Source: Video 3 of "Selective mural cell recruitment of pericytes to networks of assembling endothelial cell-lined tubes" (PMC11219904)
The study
The authors compare two kinds of human mural cell, brain vascular pericytes and coronary artery smooth muscle cells (CASMCs), cultured with human endothelial cells in 3D collagen gels, a serum-free assay used to study blood vessel assembly.

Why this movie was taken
It belongs to a set of live recordings comparing the two mural cell types. The file has no caption; from its number and the text it should be human umbilical vein endothelial cells, not primed with VEGF, mixed with CASMCs. Both were suspended in type I collagen (2.5 mg/mL) with FGF-2, SCF, IL-3, SDF-1α and insulin in the medium. Green is GFP, carried by the mural cells; the grey transmitted-light image shows all cells, and the endothelial cells have no fluorescent label. Single panel, 10x objective, one image every 10 min; the paper gives 0 to 72 h, but no clock or scale bar is visible in the frames supplied.

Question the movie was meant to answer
How do the green mural cells and the unlabelled endothelial cells behave over time, and how do they relate to each other in space?

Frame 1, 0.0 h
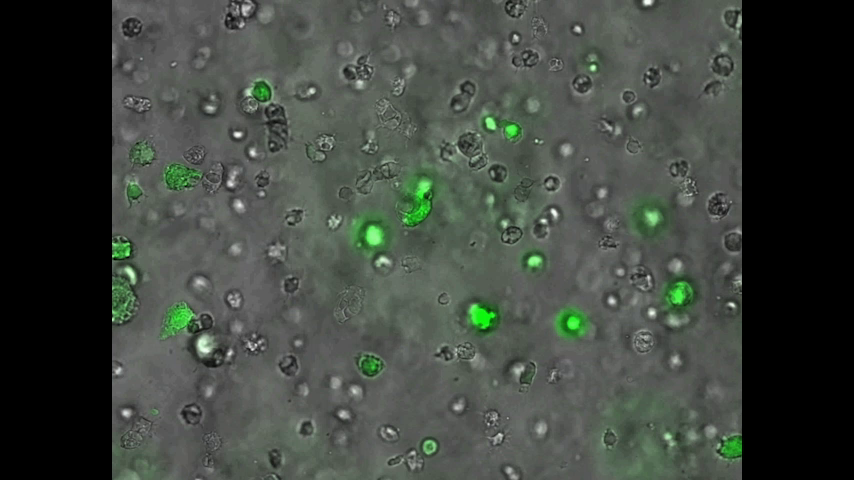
Two human cell types have just been mixed as single cells in a collagen gel, and almost no tissue architecture exists yet. The endothelial cells are the vessel builders. In this kind of assay, they are known to grip collagen through integrins, form vacuoles and lumens with Rho-GTPase signalling, and cut tunnels through the matrix with membrane-type metalloproteinases, while FGF-2, SCF, IL-3, SDF-1α and insulin support their survival and morphogenesis. Mural cells, drawn in by endothelial factors such as PDGF-BB, normally settle on the tube's outer wall and help deposit basement membrane. The experiment asks whether coronary smooth muscle cells do this, or behave independently of the tubes.

Most unlabelled cells, presumably endothelial, are still round and scattered through the gel's depth, alone or in pairs and small clumps. Some already carry short spiky protrusions, so matrix adhesion has begun, and a few contain clear compartments that may be early vacuoles. The GFP-bearing smooth muscle cells are fewer and often larger; several are round, while others have become wedge-shaped. One curves around a clear, rounded body that could be an endothelial cell or its own vacuole. A few others touch unlabelled neighbours, but random mixing could explain these contacts, so they do not yet show recruitment.

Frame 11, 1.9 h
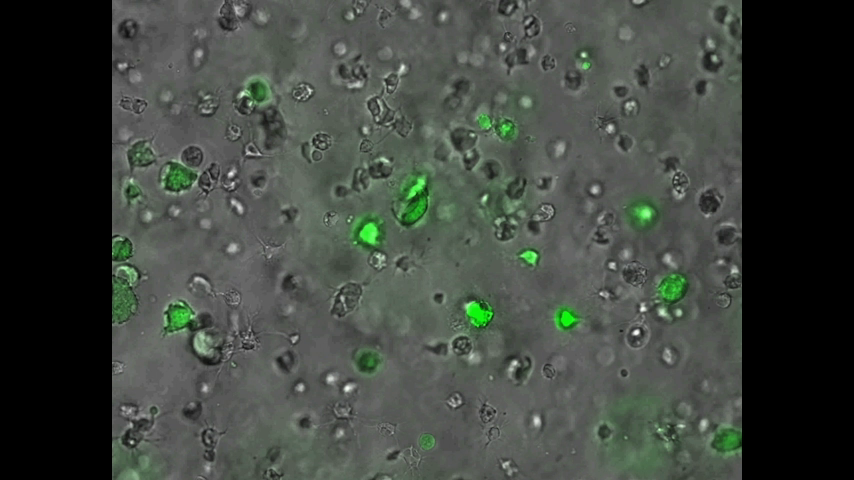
The unlabelled, presumably endothelial cells are shifting from rounded suspension cells to anchored cells that probe the collagen. More of them now bear several thin, sometimes branched processes, and some reach toward neighbours. Such processes were already lengthening on individual cells by 1.3–1.5 h, so they are not just revealed by the focus shift just before 1.9 h, although that shift exaggerates the change. Integrin adhesion with Cdc42- and Rac-driven actin assembly probably powers this probing. Cell bodies have hardly moved, so there is little net migration yet.

The GFP-bearing smooth muscle cells respond less uniformly. A dim one at the left margin, round and granular at 0 h, puts out pointed tails by 1.5–1.7 h, within a steady focal plane, so at least one mural cell is also gripping the matrix. Other apparent changes arise only in the refocused 1.9 h frame: the crescent-shaped cell looks like a spindle, the wedge-shaped cell looks compact and two bright cells look pointed, whereas at 1.7 h they kept their earlier outlines. These are therefore different slices through thick cells rather than established shape changes. No multicellular tube is visible, and no smooth muscle cell has clearly moved toward endothelial cells; contacts still look inherited from mixing.

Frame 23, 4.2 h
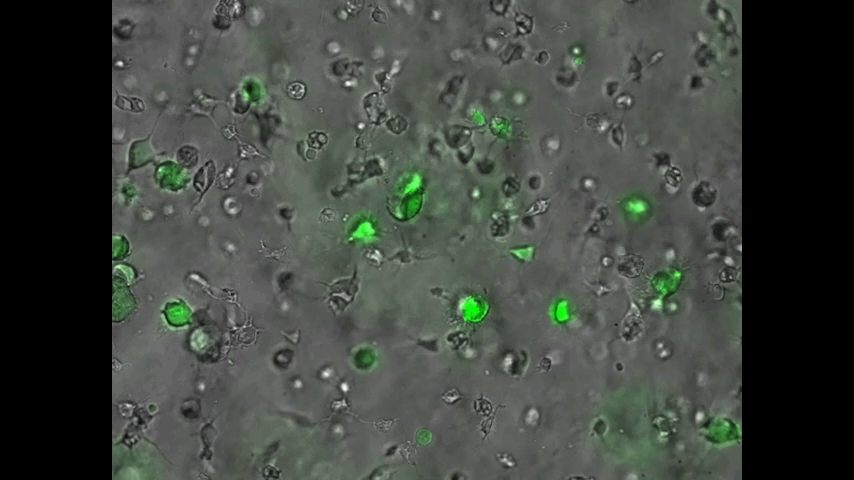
The presumed endothelial cells are moving from short, all-round probing to polarised extension: one near the centre changes from rounded to a spindle with a process at each end by 3.8–4.2 h, and several others now send long thin arms into the collagen. In the upper left, processes span gaps between bodies in what may be an early chain. Bodies have barely shifted, so cells seem to reach for neighbours before travelling. Probably Rac- and Cdc42-driven protrusion pulls on fibres, perhaps with local proteolysis. I see no multicellular lumen.

The smooth muscle cells also engage the matrix, in their own ways. Another at the left margin draws out a long process. One small pointed cell now appears as a flat triangle, but it widens at focus steps around 3.0 and 3.6 h, so spreading is likely rather than shown. Its total GFP then falls without further widening, so it may be leaving the focal plane as well as thinning. Two rounded cells show fine radial spikes, perhaps partly revealed by the same refocusing; others stay round. None clearly homes to endothelial cells.

The crescent-shaped cell and its clear body now share one smooth outline, which would fit a large vacuole. By 3.6–4.2 h an unlabelled cell below has extended an arm up to this outline, so here the endothelial side makes the contact.

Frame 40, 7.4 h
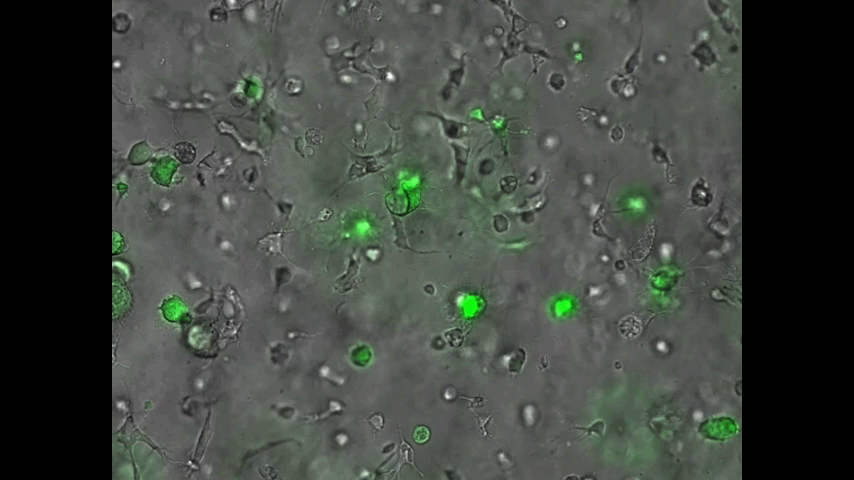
The presumed endothelial cells are moving from solitary probing to early multicellular assembly. Near the top, neighbours stretch into a branched cluster by about 6.3 h. Left of the spiky smooth muscle cell, rounded cells become long and tapered from about 5.3 h, and another group spreads into a broad, branched shape. Probably integrin traction and matrix cleavage let cells align, while cell-cell junctions stabilise contacts. Clear spaces enclosed by unlabelled cells at lower left could be vacuoles or an early lumen, but no continuous tube is resolved.

The smooth muscle cells mostly change shape in place. The triangular cell narrows into a thin spindle by 6.8–7.4 h, and the spiky one extends longer, branching processes; several others remain rounded, with little net travel. Below the crescent-shaped cell, the unlabelled cell whose arm already touched it thickens that arm and shifts its body up along it, leaving a long trailing process. The contact is thus kept and strengthened from the unlabelled side. That single encounter may be chance, and I see no smooth muscle cell coating the endothelial clusters.

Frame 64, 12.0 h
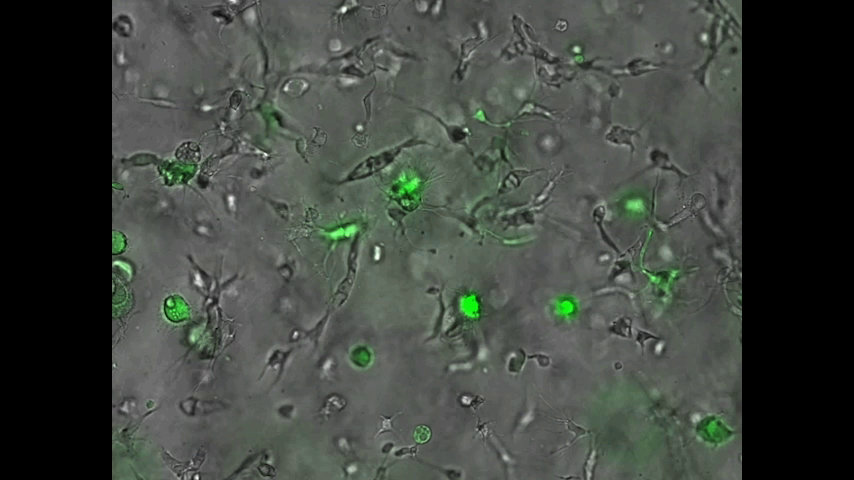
The presumed endothelial cells are now joining into short cords. The cell below the spreading smooth muscle cell lengthens from about 8.2 h and by 12.0 h runs down toward a neighbouring group, while the upper-right cluster extends sideways into a chain. Clear compartments inside this cord and in the large spindle beside the crescent-shaped cell could be vacuoles, but I see no continuous lumen. The clear spaces at lower left have gone as that group became branched, so they were not a lasting lumen.

Several smooth muscle cells spread with little net travel, probably through integrin adhesion and actin-driven protrusion. One flattens into a spiky bar by 8.9 h, its edge meeting the endothelial cord. At right, another reaches an unlabelled neighbour with a GFP-bearing process by 9.3–10.1 h, then from about 11 h grows a second, longer one upward to meet unlabelled processes by 12.0 h. The crescent cell's clear body is already subdivided by about 8.5 h and shrinks as radial spikes lengthen, favouring its own vacuole over a neighbour, though an enclosed dying cell remains possible. These are contacts at tips and edges, not wrapping, and several smooth muscle cells stay round.

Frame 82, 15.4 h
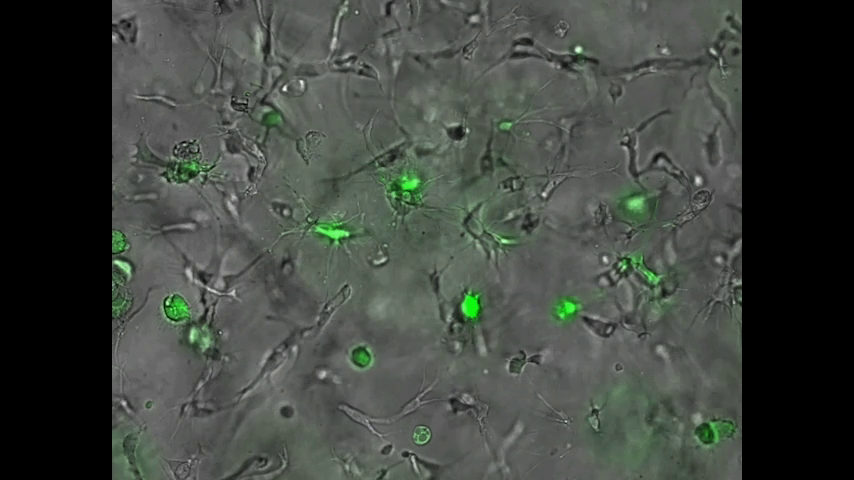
The presumed endothelial cells are linking short cords into longer, branching ones, and they remodel faster than the smooth muscle cells. The cord that touched the spiky bar-shaped smooth muscle cell pulls its tip away from about 13.1–13.7 h while its other end merges with the lower-left group, so that contact was transient. The cord now looks broader, with a blunt, clear-edged tip that could hold an early lumen, though no continuous one is resolved. The upper-right chain also lengthens, and new branches join cells near the bottom. Endothelial traction and matrix cleavage probably drive this.

The smooth muscle cells mostly stay put and probe. The bar-shaped cell lengthens its thin spikes, while the right-hand cell loses its long process between 13.7 and 14.2 h and becomes a short bar slightly nearer its unlabelled neighbours, perhaps by actomyosin contraction. Below the crescent cell, an unlabelled arm extends, bulges at its tip at 13.7 h, then withdraws. Contacts are thus made and lost, without smooth muscle coating the cords.

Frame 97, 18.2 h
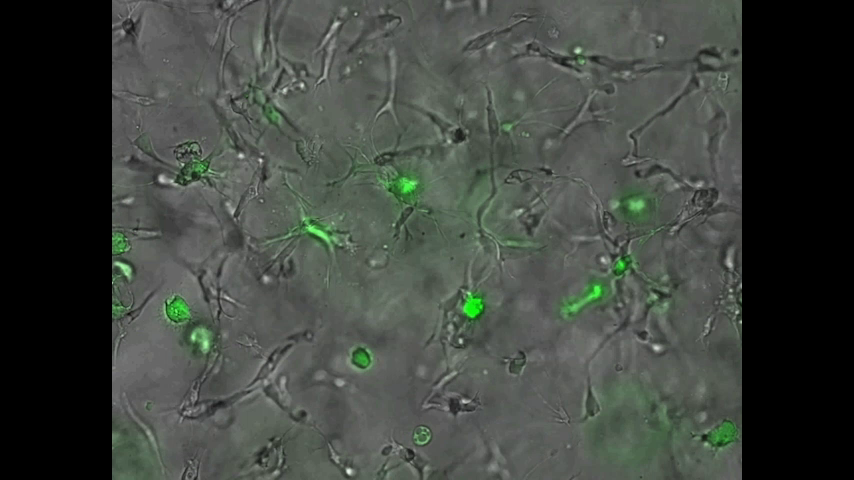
The presumed endothelial cells are joining separate pieces into a longer network, while two smooth muscle cells become more active beside it. At right, a spiky unlabelled cell elongates by 16.7 h and meets an arm from its neighbour by 17.3 h, forming an arched cord that ends at the right-hand smooth muscle cell. That cell stretches at 16.0 h, then contracts into a small body at this junction. The nearby rounded smooth muscle cell sends a process the same way from 16.0 h. Its GFP shifts into the tip by 18.2 h, consistent with actomyosin pulling the body forward. This is the clearest directed movement so far, perhaps PDGF-BB-guided, but following collagen aligned by traction, or the other smooth muscle cell, is equally possible.

The lower-left cord pulls back, loses its blunt tip and branches, so an early lumen there is unsupported. Other smooth muscle cells still probe in place or remain round, and none visibly wraps a cord.

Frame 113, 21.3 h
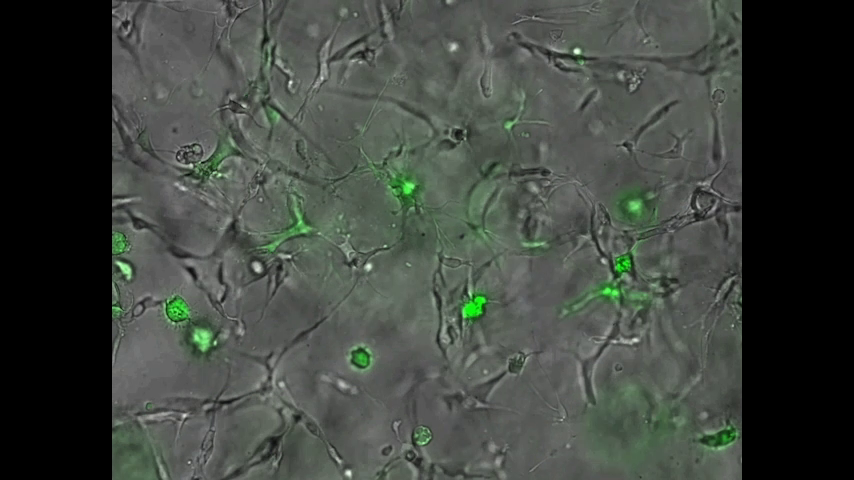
The presumed endothelial cells are bridging gaps by travelling as well as reaching. Below the radially spiked central smooth muscle cell, an unlabelled cell lengthens from 18.8 h, moves down and reaches the top of the cord beside the bright, compact smooth muscle cell by 20.7–21.3 h. The lower-left cord becomes a branched node by 19.8 h, then sends a thin strand back toward the cell beside the former bar-shaped smooth muscle cell. These links probably follow collagen tensioned by traction; a continuous lumen is still unresolved.

The right-hand rounded-to-elongated smooth muscle cell continues its slow advance: its GFP-rich front reaches the cord junction and branches there by 21.3 h, while a thin tail trails behind. This strengthens the case for directed movement, but not for PDGF-BB specifically. The bar-shaped cell becomes three-armed, and another at left spreads away from a lobed clear body that stays put, suggesting they are separate objects. Several others remain round; none clearly wraps a cord.

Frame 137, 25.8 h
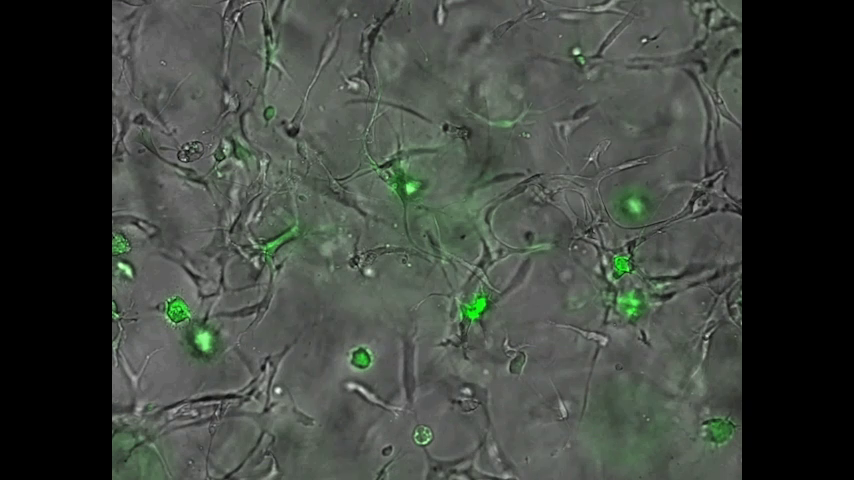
The presumed endothelial cells are trading long, weak links for denser nodes. The thin strand from the lower-left node toward the three-armed smooth muscle cell is lost by about 23.6 h, and the node draws in to a compact bundle. At right, several unlabelled processes converge from 23.6 h on the junction with the compact smooth muscle cell, and the right-hand vertical cord becomes more distinct. Traction probably keeps stable contacts and breaks overstretched ones. No continuous lumen is resolved.

The advancing smooth muscle cell finishes its crossing: its GFP moves past the cord by 22.8 h, its tail fades by 25.8 h, and it becomes a compact, then broader body. It stops beside the junction rather than spreading along it, so arrival has not led to coating, though defocus hides its edges. Other smooth muscle cells retract too: the three-armed cell shortens to a bar, and the one beside the lobed body shrinks and dims. The lower-right elongated cell rounds up with spikes by 25.8 h, possibly through actomyosin contraction.

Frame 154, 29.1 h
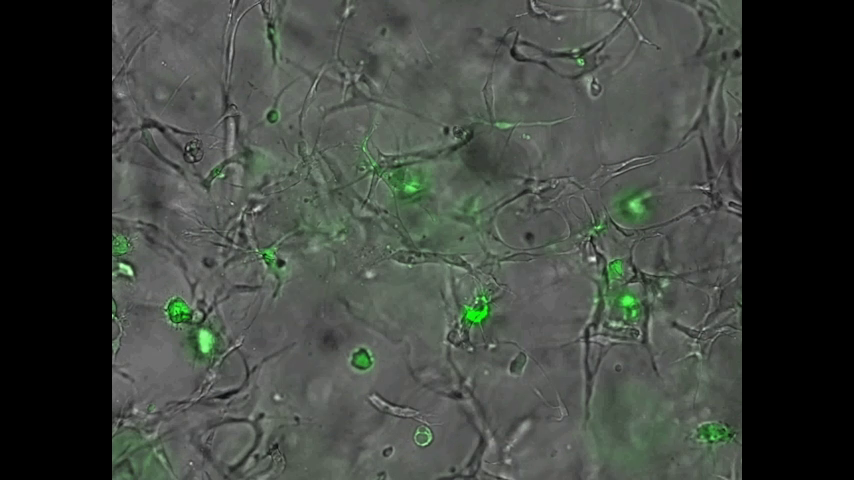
The presumed endothelial cells are closing cords into loops around patches of collagen, while thick bundles can still come apart. Near the centre, a horizontal cord strengthens from 27.4 h and meets the right-hand node by 27.9–28.5 h, completing a ring; another cord joins the region below the bright, spiky smooth muscle cell. The heavy lower-left bundle thins and splits from about 27.9 h, so density alone does not make a cord stable. Paired edges with clear interiors in the central cord are possible early lumens, but no continuous one is resolved.

The thin GFP-bearing spindle at the base of this ring slides along the closing cord toward the node while its signal halves by 29.1 h. This is a short, local cord-following, though traction on the cord could carry it. At right, unlabelled cells form a frame around two smooth muscle cells by 28.5–29.1 h, and the upper of these loses its corners and rounds, so here cords close around mural cells rather than being coated by them. Others differ: the left bar contracts to a compact body, the lower-right cell flattens, and one near the top lengthens a thin process. A GFP-bearing strand brightens at the node from 28.5 h while the spindle is still visible apart from it, so the spindle is not clearly its parent.

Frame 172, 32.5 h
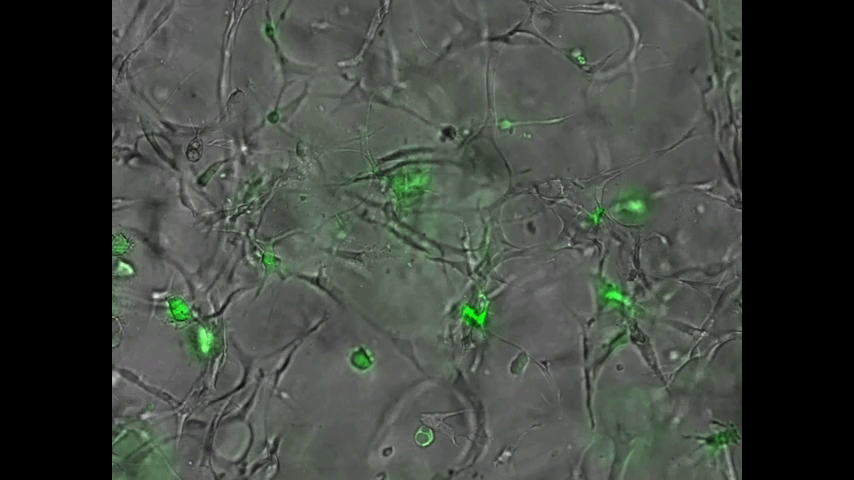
The presumed endothelial cells keep rewiring, and the loops they closed are not yet stable. The frame around the two right-hand smooth muscle cells loses its lower crossbar and collapses inward from 30.2 h, and its left cord is cut off from the upper node by about 31.9 h. Elsewhere cords multiply: several run from the centre down to the bright, spiky smooth muscle cell, a long strand crosses the lower gap from about 30.8 h, and the lower-left bundle reopens into arches. The paired edges in the central cord do not persist, weakening that early-lumen reading.

The bright central smooth muscle cell now curves beneath a small clear pocket rimmed by thin GFP, from about 30.2 h, just where these cords converge. It could be holding endothelial processes or its own vacuole. The enclosed smooth muscle cells respond as the frame collapses: the lower spreads, the upper stretches towards it, and by 31.9–32.5 h their GFP forms one oblique mass, probably touching or overlapping. A GFP-bearing process also follows the arched cord below, though not wrapping it. The strand at the node lengthens, then contracts into a small spiky body, suggesting a separate cell. Traction from both cell types could drive this collapse.

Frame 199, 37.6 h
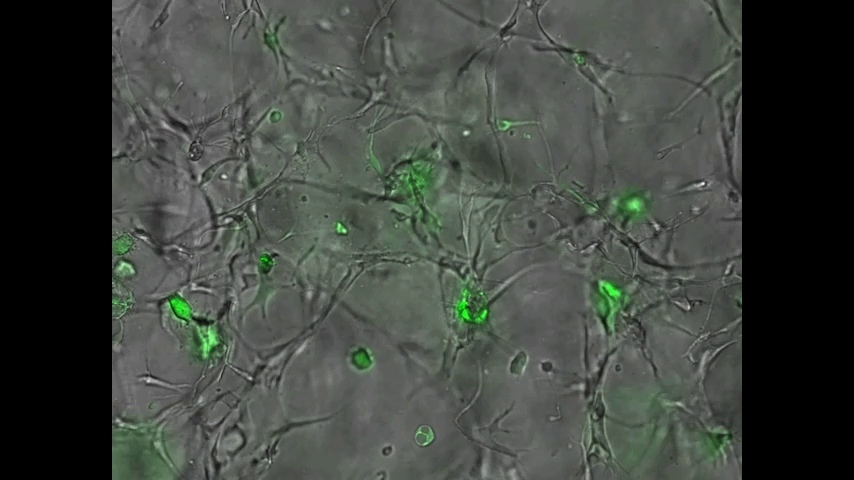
The presumed endothelial cells are extending the network through new links while losing older cords. The lower-left branch lengthens toward the centre from about 35.0 h and joins the cords above the bright, spiky smooth muscle cell by 36.9–37.6 h. A thick oblique cord also forms from the right-hand node, and the lower-right vertical cord gains branches, while the large arch below the centre disappears. Traction probably recruits cells along tensioned collagen; no continuous lumen is resolved.

Some smooth muscle cells now fit more closely against this network. The bright central cell, already curved under a small clear pocket, opens into a wider spiky cup from 35.0 h, and by about 37.0 h its GFP forms a nearly closed ring around that pocket. One cell encircling converging cords would look like this, but so would its own vacuole or two touching cells. At the node, the small spiky body lengthens along the cord by 36.9 h. These are local associations, not coating: the left-hand bar rounds up by 35.9 h, the right-hand pair's GFP condenses into a wedge, and isolated cells remain round.

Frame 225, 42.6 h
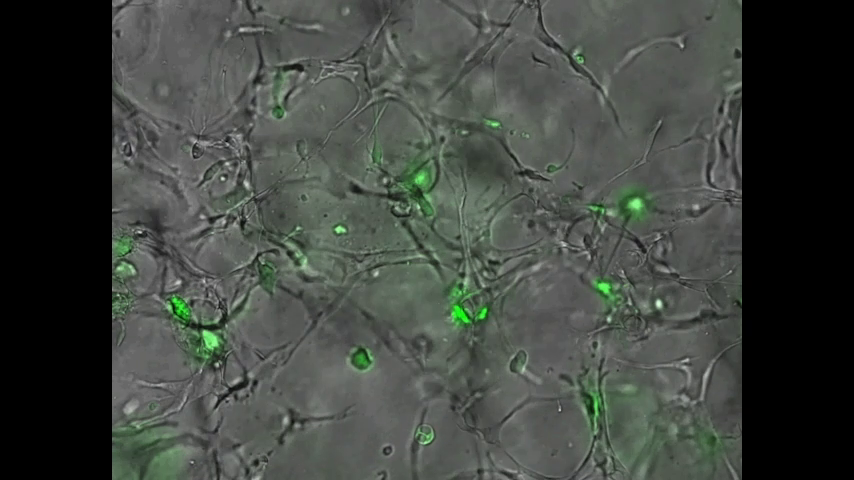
The right-hand smooth muscle pair separates, giving the clearest alignment yet of a mural cell with a cord. The lower cell parts from its compact partner between 38.4 and 39.3 h, sits on the upper end of the lower-right vertical cord, then moves steadily down with it and stretches along it by 41.8–42.6 h. The earlier merged wedge was therefore two touching cells. The smooth muscle cell may be crawling along the endothelial surface, but the cord's top end recedes as it descends, so a retracting cord could equally be towing it. Its GFP lies along the cord without visibly encircling it.

The central cup-shaped cell stays put while its GFP gathers into two lobes below converging cords, so it behaves more like an anchor than a coat. At left, the rounded former bar spreads again from about 40.1 h, dimming as it flattens.

The presumed endothelial cells build broad arches at the top while the lower-left branches thin. Parallel edges in the cord above the cup are only a possible lumen.

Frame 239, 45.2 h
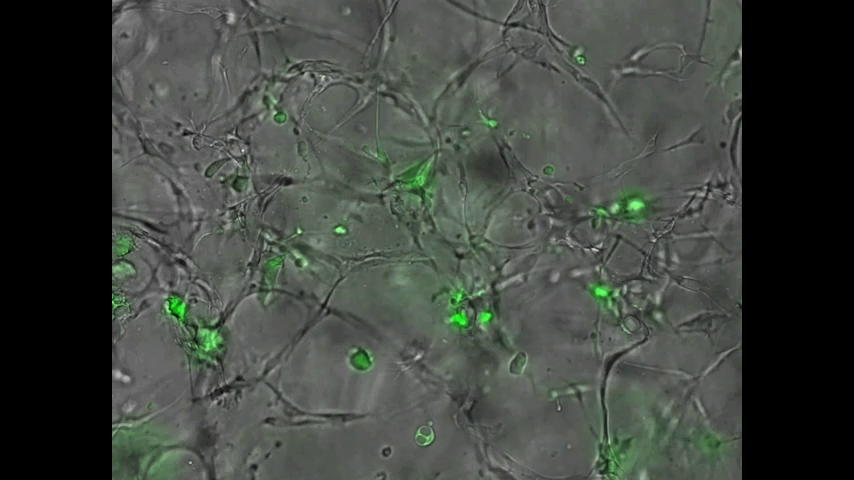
The lower-right smooth muscle cell keeps travelling down its cord, and now the two part ways. It is stretched along the cord at 42.6–42.9 h, shortens by 43.5–43.9 h, then reaches the lower edge as a spread, branched cell by 45.2 h. The unlabelled cord meanwhile stays connected above it and grows a thick side arm by 43.9 h, whose far end leaves its right-hand attachment by 44.8 h and swings up to the ring-shaped structure by the compact smooth muscle cell. This favours crawling along the cord over being towed by it, and its passage has left no visible GFP-bearing coat.

Elsewhere, the central cup stays anchored but sends small GFP-bearing extensions toward the cords, while the cell above it spreads into a triangle; refocusing may sharpen its edges. A long-tailed smooth muscle cell rounds up. The paired edges above the cup collapse to a thin strand, weakening the lumen reading there, while presumed endothelial cells strengthen the top arches.

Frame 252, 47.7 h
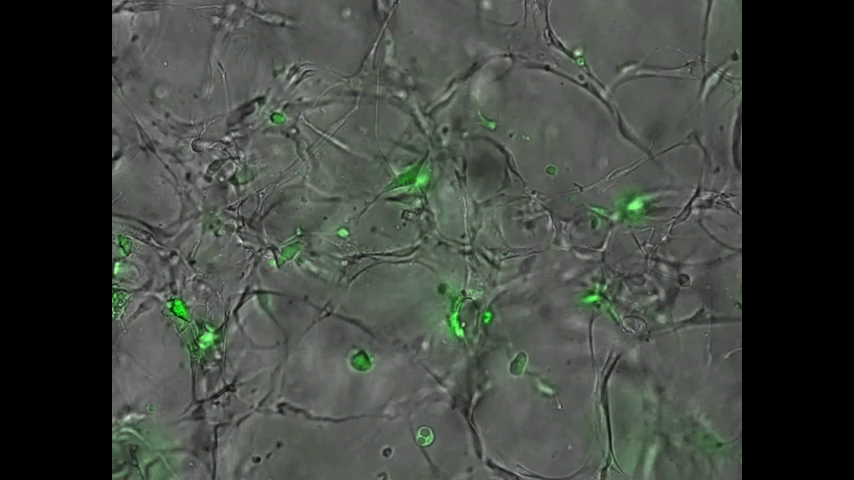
The presumed endothelial cells keep exchanging weak links for new bridges. The free tip of the upper-right cord reaches the oblique strand ahead of it by about 47 h, closing a wide arch. In the lower left, the long diagonal cord breaks up after 46.4 h, while another extends across the gap and nearly reaches the node below the central smooth muscle cell. The lower-right cord pulls away from the ring-shaped structure by about 46.9 h, as expected if traction exceeds adhesion. Two parallel edges there could be a lumen or just two strands.

The central smooth muscle cell's GFP consolidates by 46.9 h into a long crescent with a smaller lobe opposite, flanking unlabelled outlines where cords converge. This is the closest arrangement to partial wrapping yet, though its own vacuole or two cells could look similar. The triangular cell above contracts, then sends a long process down and left by 47.3 h, so it is still probing. The travelling smooth muscle cell's distinct signal leaves the lower edge by 46.0 h, again leaving no visible coat.

